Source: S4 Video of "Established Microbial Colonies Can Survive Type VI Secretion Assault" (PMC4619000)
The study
The authors combine individual-based simulations with live competition experiments to examine type VI secretion (T6S), a contact-dependent system that injects effector proteins into neighbouring cells, and how it affects populations of two bacterial strains growing together.

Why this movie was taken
It gives a single-cell view of the live competition. T6S+ Vibrio cholerae str. 2740-80 carrying VipA-msfGFP (green, labels the T6S sheath) is mixed 1:1 with unlabelled, T6S-negative target Escherichia coli MG1655 (dark rods without green). Cells were grown to OD600 about 1, placed on an LB 1% agarose pad and imaged at 37°C, starting 10-20 min after mixing. Green is overlaid on a greyscale transmitted-light image (probably phase contrast; not stated). Two fields, 60 frames each, 20 s apart (about 20 min per field); the file has 120 frames, so the fields seem to play one after the other, with a jump to a different field probably near frame 60. No clock or scale bar is visible in the frames supplied.

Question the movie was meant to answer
What happens over time to cells of each species, in groups of different sizes and where the two species touch?

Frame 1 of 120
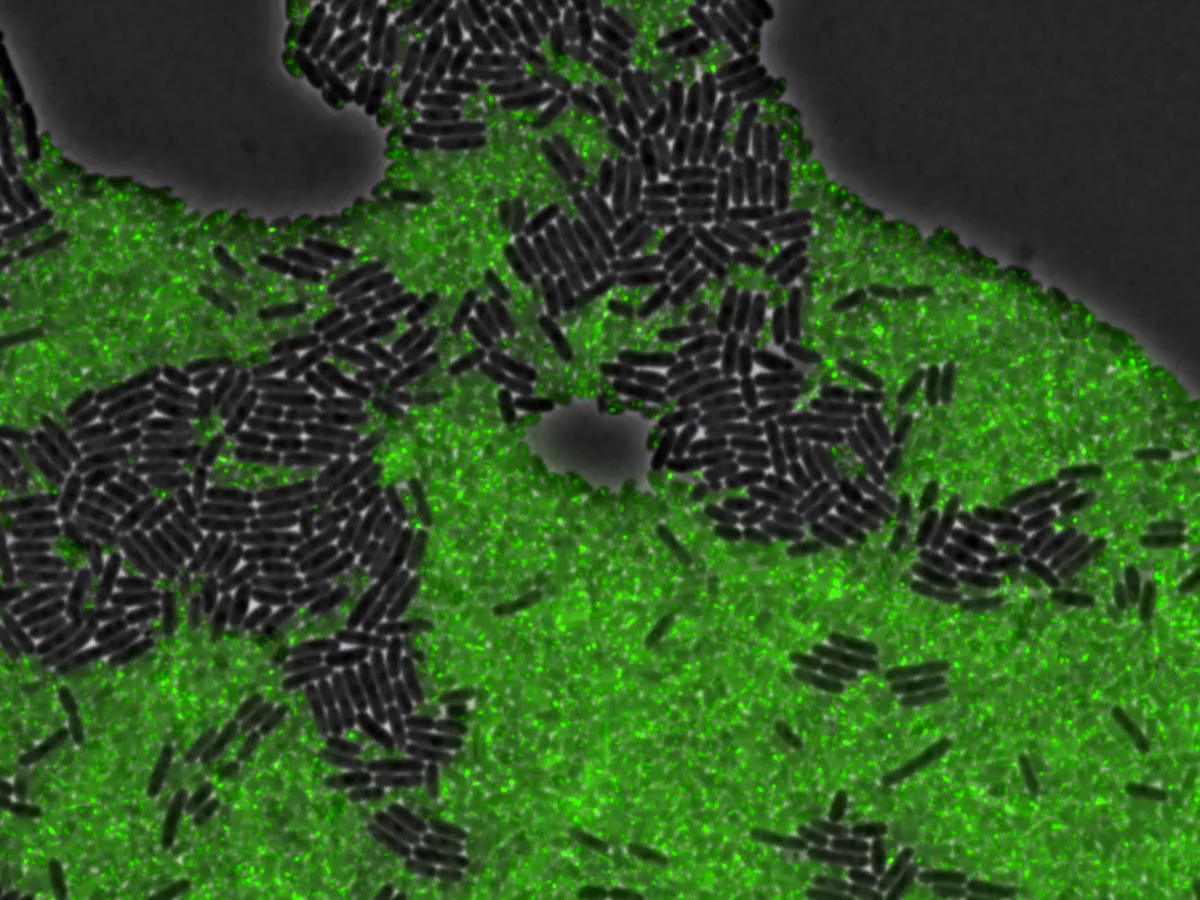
This is a contact-killing contest between two species packed side by side on agar. *V. cholerae* 2740-80 is known to assemble its T6S constitutively: VipA and VipB polymerise into a long sheath around an effector-tipped tube, the sheath contracts in under 5 ms and drives the tube into an adjacent cell, and ClpV then disassembles it (PMC4632598). Effectors known from other *V. cholerae* strains attack the target's wall and inner membrane, while immunity proteins protect sister cells (PMC3857813). *E. coli* MG1655 has no weapon of this kind here, so its defence is growth and geometry, since only cells within reach of an attacker can be hit.

The attackers look armed across the whole population: VipA-msfGFP forms bright foci, probably sheaths, over a diffuse pool of unassembled subunits. One frame cannot tell extended from contracted sheaths, and 20 s sampling will miss the firing itself.

*E. coli* occupies large rafts, small clusters and single cells engulfed by *V. cholerae*. Most appear as intact, dense rods, though a few dark, irregular border cells suggest that killing began in the 10-20 min since mixing. Most cells inside the rafts touch only kin, except around a few small *V. cholerae* pockets in the left raft, whereas isolated cells are exposed on all sides. The movie can therefore test whether singles and borders die first while raft centres survive and grow.

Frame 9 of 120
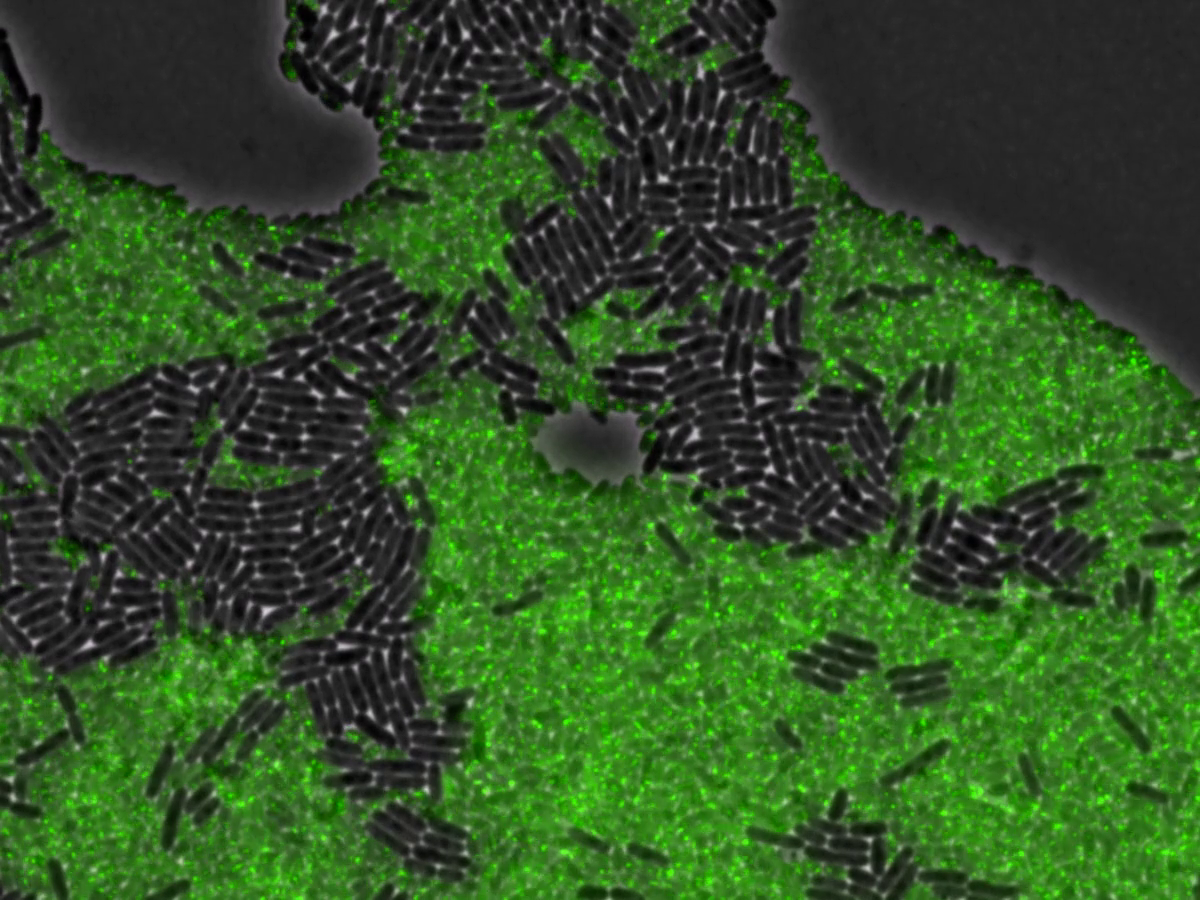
The attackers keep cycling their weapon, and within these 160 s the first *E. coli* injuries show along the lines of contact. Where the right raft meets the enclosed gap, a border rod turns into a compact dark body within about 40 s. After about 2 min, rods at that raft's outer edge and below the smaller raft beside it also begin to darken and shorten, probably because breached envelopes let the cytoplasm condense or the cell round up. One of two neighbouring *E. coli* in the lawn loses its density and leaves a pale streak, as expected of lysis.

The VipA-msfGFP foci change position and brightness within a nearly stationary lawn, consistent with sheath turnover. In other work a sheath assembles in 20-30 s and is dismantled over tens of seconds after contraction (PMC4632598), so many cells have probably fired.

Most targets, including almost all single rods surrounded by attackers, stay dense. That fits a need for a well-aimed hit, then time for effectors to weaken wall and membrane.

Meanwhile both populations grow: *E. coli* cover rises by about 6% and the enclosed gap loses about a third of its area. Elongation probably drives this, so for now the rafts outpace their losses.

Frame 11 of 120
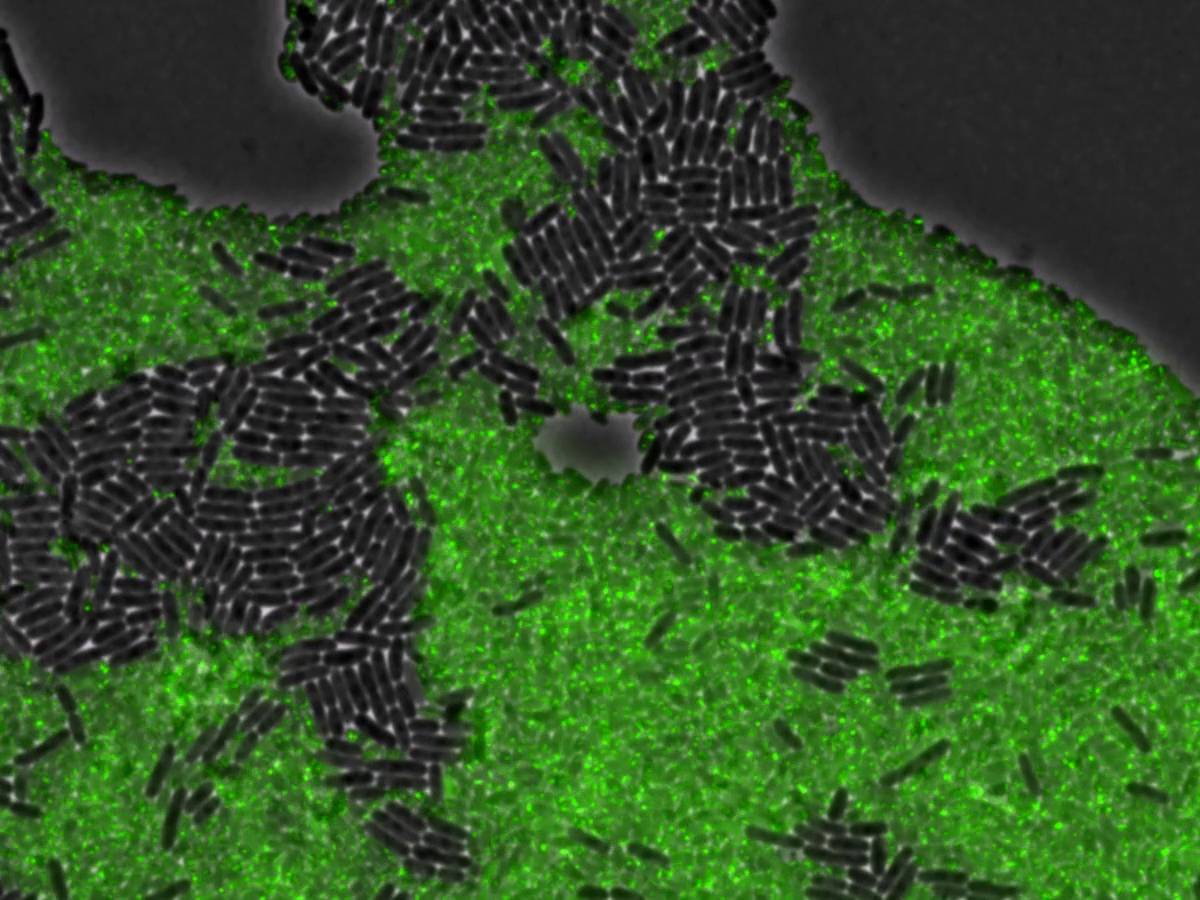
Injury now strikes *E. coli* border cells abruptly, in two different ways. On the upper edge of the left raft, facing the lawn, a rod becomes a compact dark body within a single 20 s sample. In the same sample an outer rod on the flank of the lower left raft turns into a pale ghost that keeps its rod shape. The ghost fits a cell that has lost its contents through a failed membrane while its wall still holds. The dark body could be a cell rounding up as its wall gives way, or tilting out of plane. At the right raft's outer edge and below the smaller raft beside it, rods that were already darkening finish as compact, rounded bodies.

The lone *E. coli* deep in the lawn remain dense and rod-shaped, although attackers surround them and VipA-msfGFP foci keep redistributing. Contact alone therefore does not kill at once, probably because hits are infrequent or several are needed. Most raft interiors are unchanged, as expected for cells touching only kin, and growth over this interval is hardly resolvable.

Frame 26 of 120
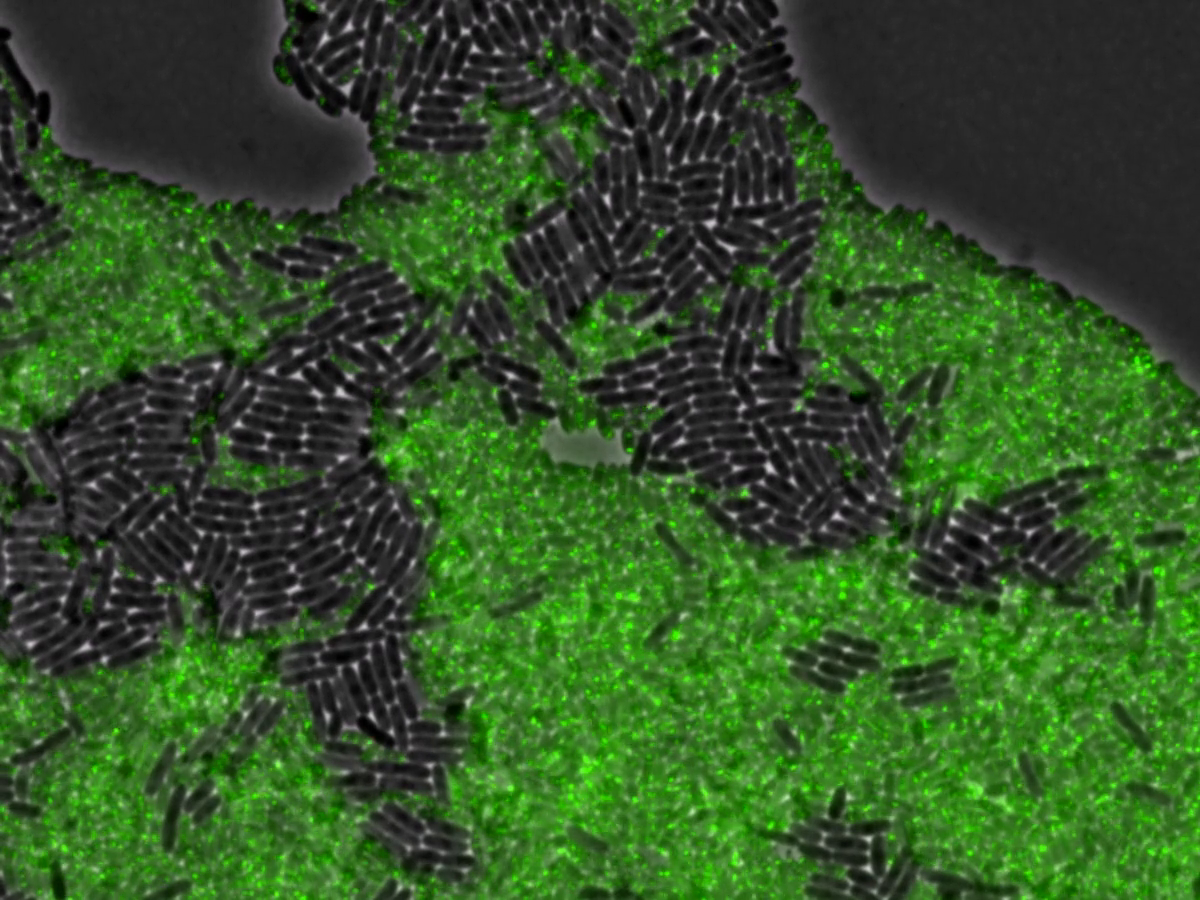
Killing is now clear, and it falls mainly on exposed *E. coli*. A long single rod deep in the lawn, beside the small clusters, blurs about halfway through these 5 min and within roughly 40 s is reduced to a faint trace that fades among the *V. cholerae*. Such abrupt loss suggests lysis once an injured envelope gives way. In the lower-left lawn, one of two rods lying end to end empties after about 2 min, while its partner fades more slowly. In the right-hand lawn, the end rod of a short chain becomes a compact dark body within the first minute and stays that way, probably a cell rounding up as its wall fails.

Exposure raises risk without fixing the time of death: other singles persist among attackers, as do the small clusters, probably because damaging hits are infrequent and random. Raft interiors remain largely dense and ordered, although the borders gather dark bodies and pale ghosts.

Growth continues alongside killing. The enclosed gap loses nearly two-thirds of its area, largely as the *V. cholerae* front advances, and its outer margins advance too. Total *E. coli* cover barely changes, so losses now roughly cancel its growth. VipA-msfGFP foci keep redistributing, consistent with continued sheath turnover.

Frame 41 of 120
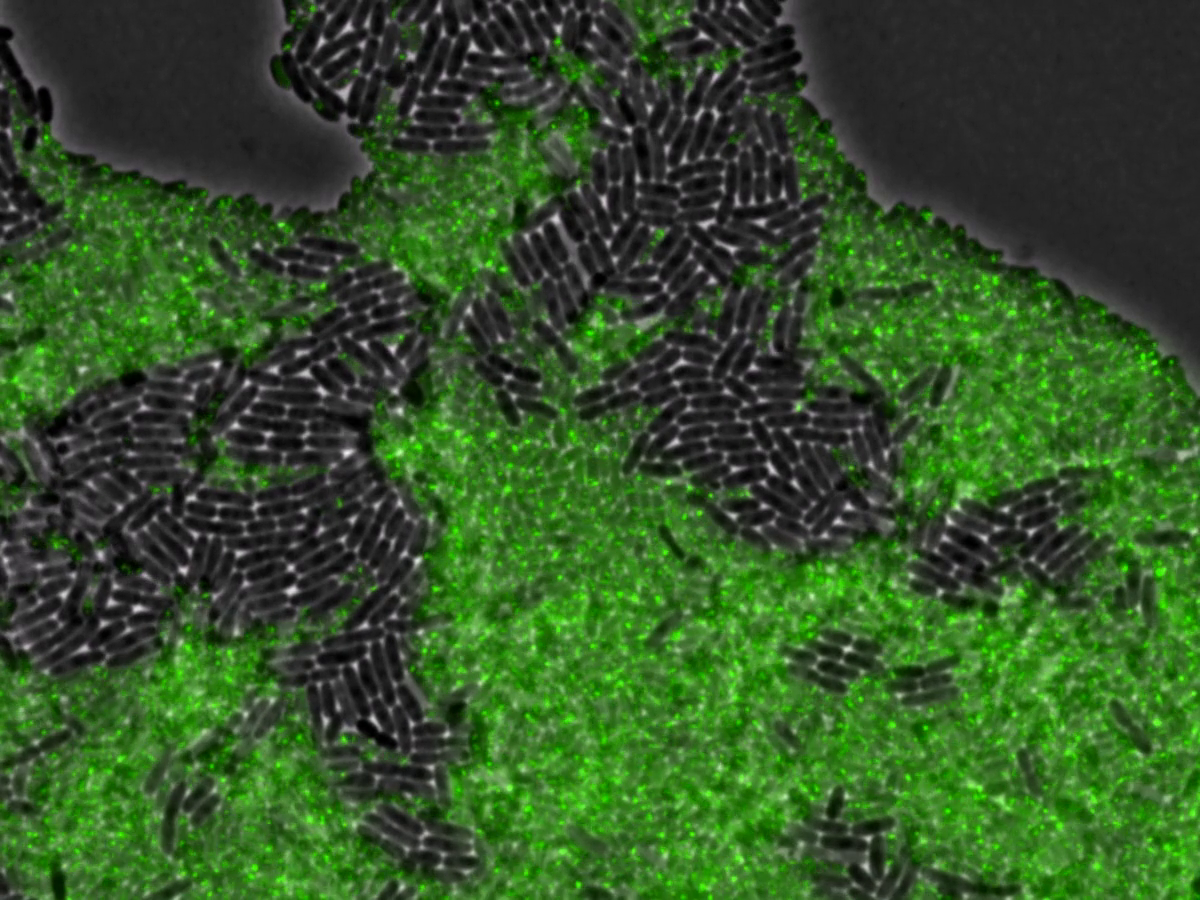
The attackers are still picking off exposed *E. coli* one at a time, and the deaths take different forms. One lone rod in the central lawn fades gradually and becomes indistinguishable from the surrounding *V. cholerae* after about 200 s, as if its contents leaked away slowly. Another single below the right-hand raft first pales, then from about 2 min becomes thinner and darker, with a dark body at one end. Its cytoplasm has probably condensed while membrane or contents bulge through a weakened wall, though a change in tilt could add to the darkening.

Damage also reaches into the rafts. Beside a *V. cholerae* pocket inside the left raft, a dark mass forms among the rods about 3 min in and grows. Compact dark bodies also appear at the left raft's lawn-facing border and in the uppermost raft near attackers, each within about 40 s. Some rods in the lower-left clusters have paled. The compact clusters and most inner raft cells survive, since kin shield many of them.

The *V. cholerae* front has closed the enclosed gap, with its cells packed side by side. Growth has probably pushed it forward, and the *E. coli* bordering that space have lost a side free of attackers.

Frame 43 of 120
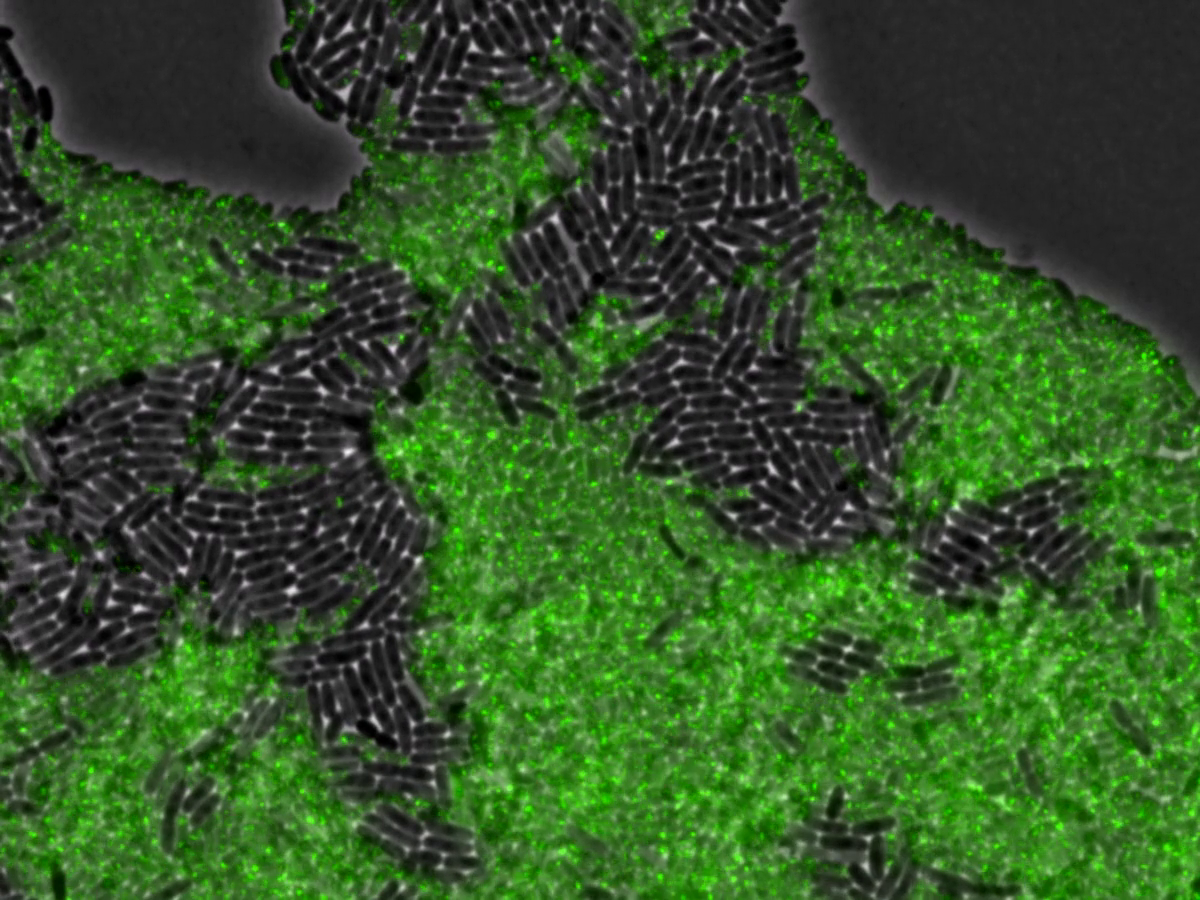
Over these 40 s the contest hardly advances. The clearest change is in the uppermost raft, where a dense rod gives way to a pale gap within one 20 s sample and its neighbours shift. Lysis would free space in this way, but a rod sliding suddenly under growth pressure would look similar. No rod visibly lyses in the two small central clusters.

The thin, dark single below the right-hand raft keeps its shape and has not cleared, so a cell with a probably condensed cytoplasm need not burst quickly. A strip in the lawn's far right brightens, possibly a rod losing density, but its outline is too poor to call a death.

Small *V. cholerae* pockets inside the left raft expose some inner *E. coli* as well. Most rods lining these pockets remain dense, consistent with infrequent lethal hits, but the dark mass beside one of them persists, so the raft is being injured from within as well as from its border.

VipA-msfGFP foci still redistribute across the lawn, as expected for sheath turnover. One focus wedged between raft cells stays put through all three samples, so it may be a slow or stalled sheath, or repeated assembly at one site.

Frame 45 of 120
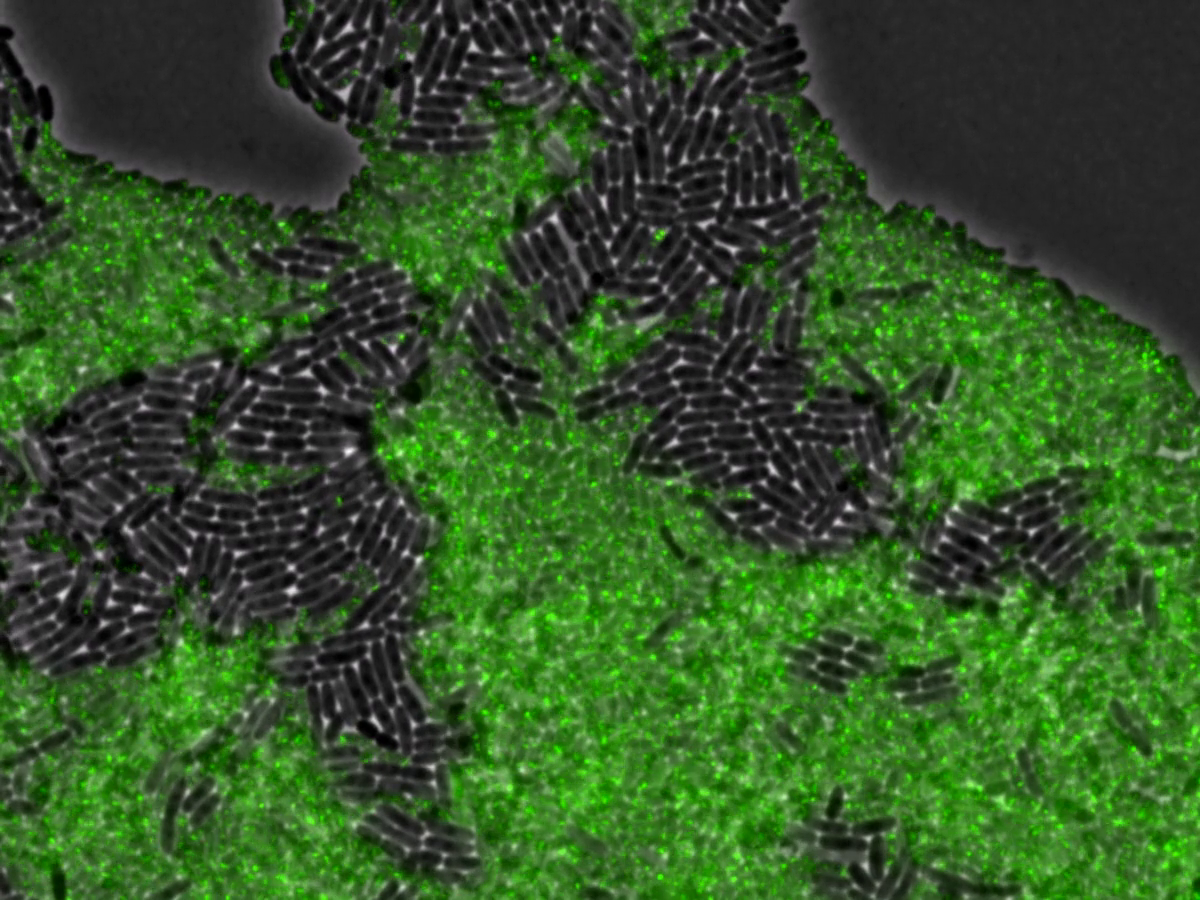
The contest proceeds by scattered injuries at the borders over these 40 s, with no broad wave of *E. coli* death. On the lawn-facing side of the lower left raft, a border rod that had looked pale gives way to a compact dark body within the last 20 s. At the lower edge of the small right-hand raft, another dark body builds up over both samples. Both probably reflect cells condensing or rounding as the envelope fails, although a tilted cell could look similar. Neither has visibly cleared. In the uppermost raft, the dark body near *V. cholerae* that formed earlier persists.

The thin, dark single below the right-hand raft also persists with its attached body, so an injured cell can remain as a condensed remnant without bursting. The pale ghost near the upper raft brightens slightly but keeps its outline, so its envelope apparently outlasts loss of contents.

The small clusters and most raft interiors stay dense. VipA-msfGFP foci keep changing across the lawn, so the slow pace of killing does not reflect an idle weapon.

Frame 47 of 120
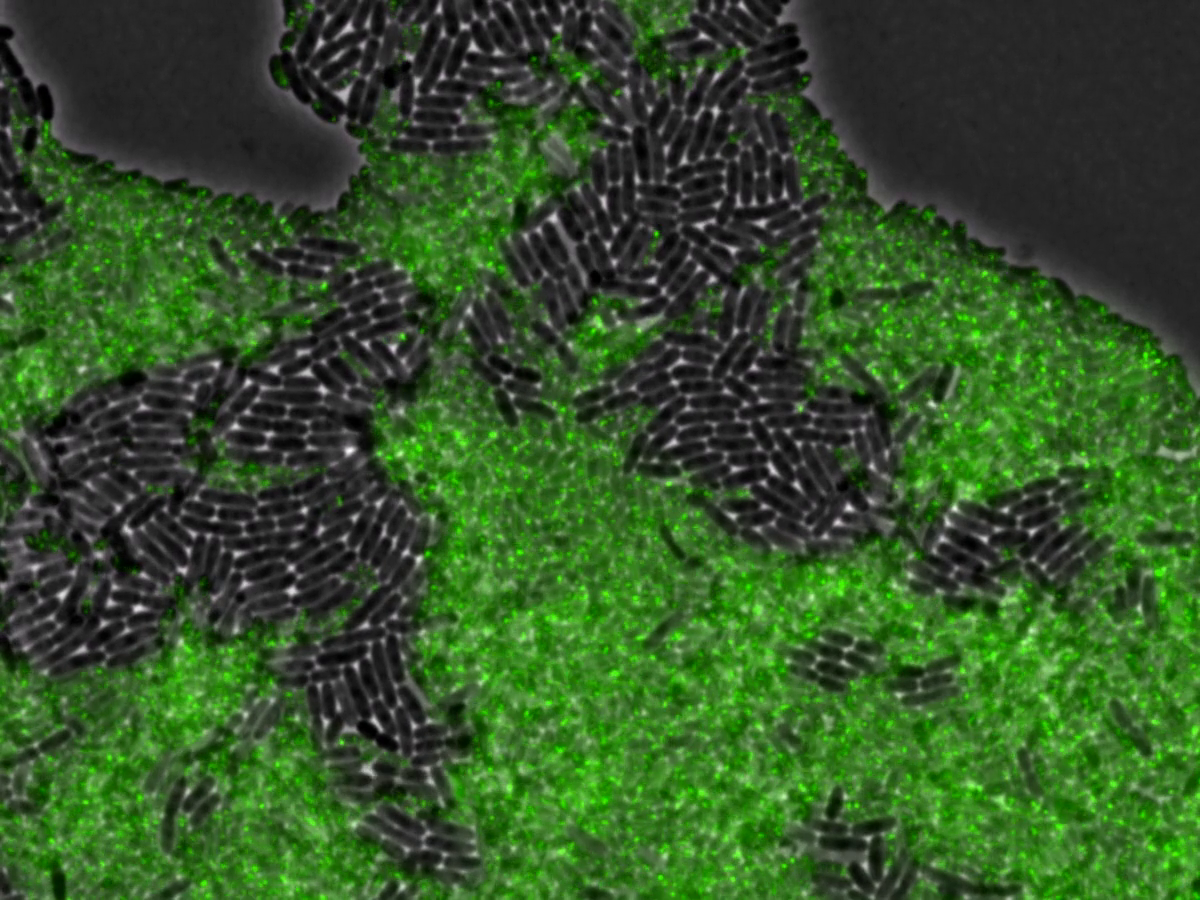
Injured *E. coli* at the borders change abruptly, while the wider contest barely moves in 40 s. The dark, rounded body on the left raft's flank, facing the central lawn, loses its compact outline by the middle sample and spreads into an irregular dark mass against the adjoining raft cells. It stays dark, so its contents have not simply dispersed; the weakened cell has probably deformed or broken up in place. In the lower left raft, a group of rods still distinct at the middle sample gives way by the last one to dark bodies beside a new pale gap. At least one cell there has probably failed, freeing space for its neighbours to shift. A rod on the lower side of the left central cluster also darkens.

The thin, dark single below the right-hand raft persists unchanged, so a condensed cell may either change shape or remain as a remnant, perhaps depending on how far its wall has been cut. Most raft interiors stay dense, and VipA-msfGFP foci keep redistributing.

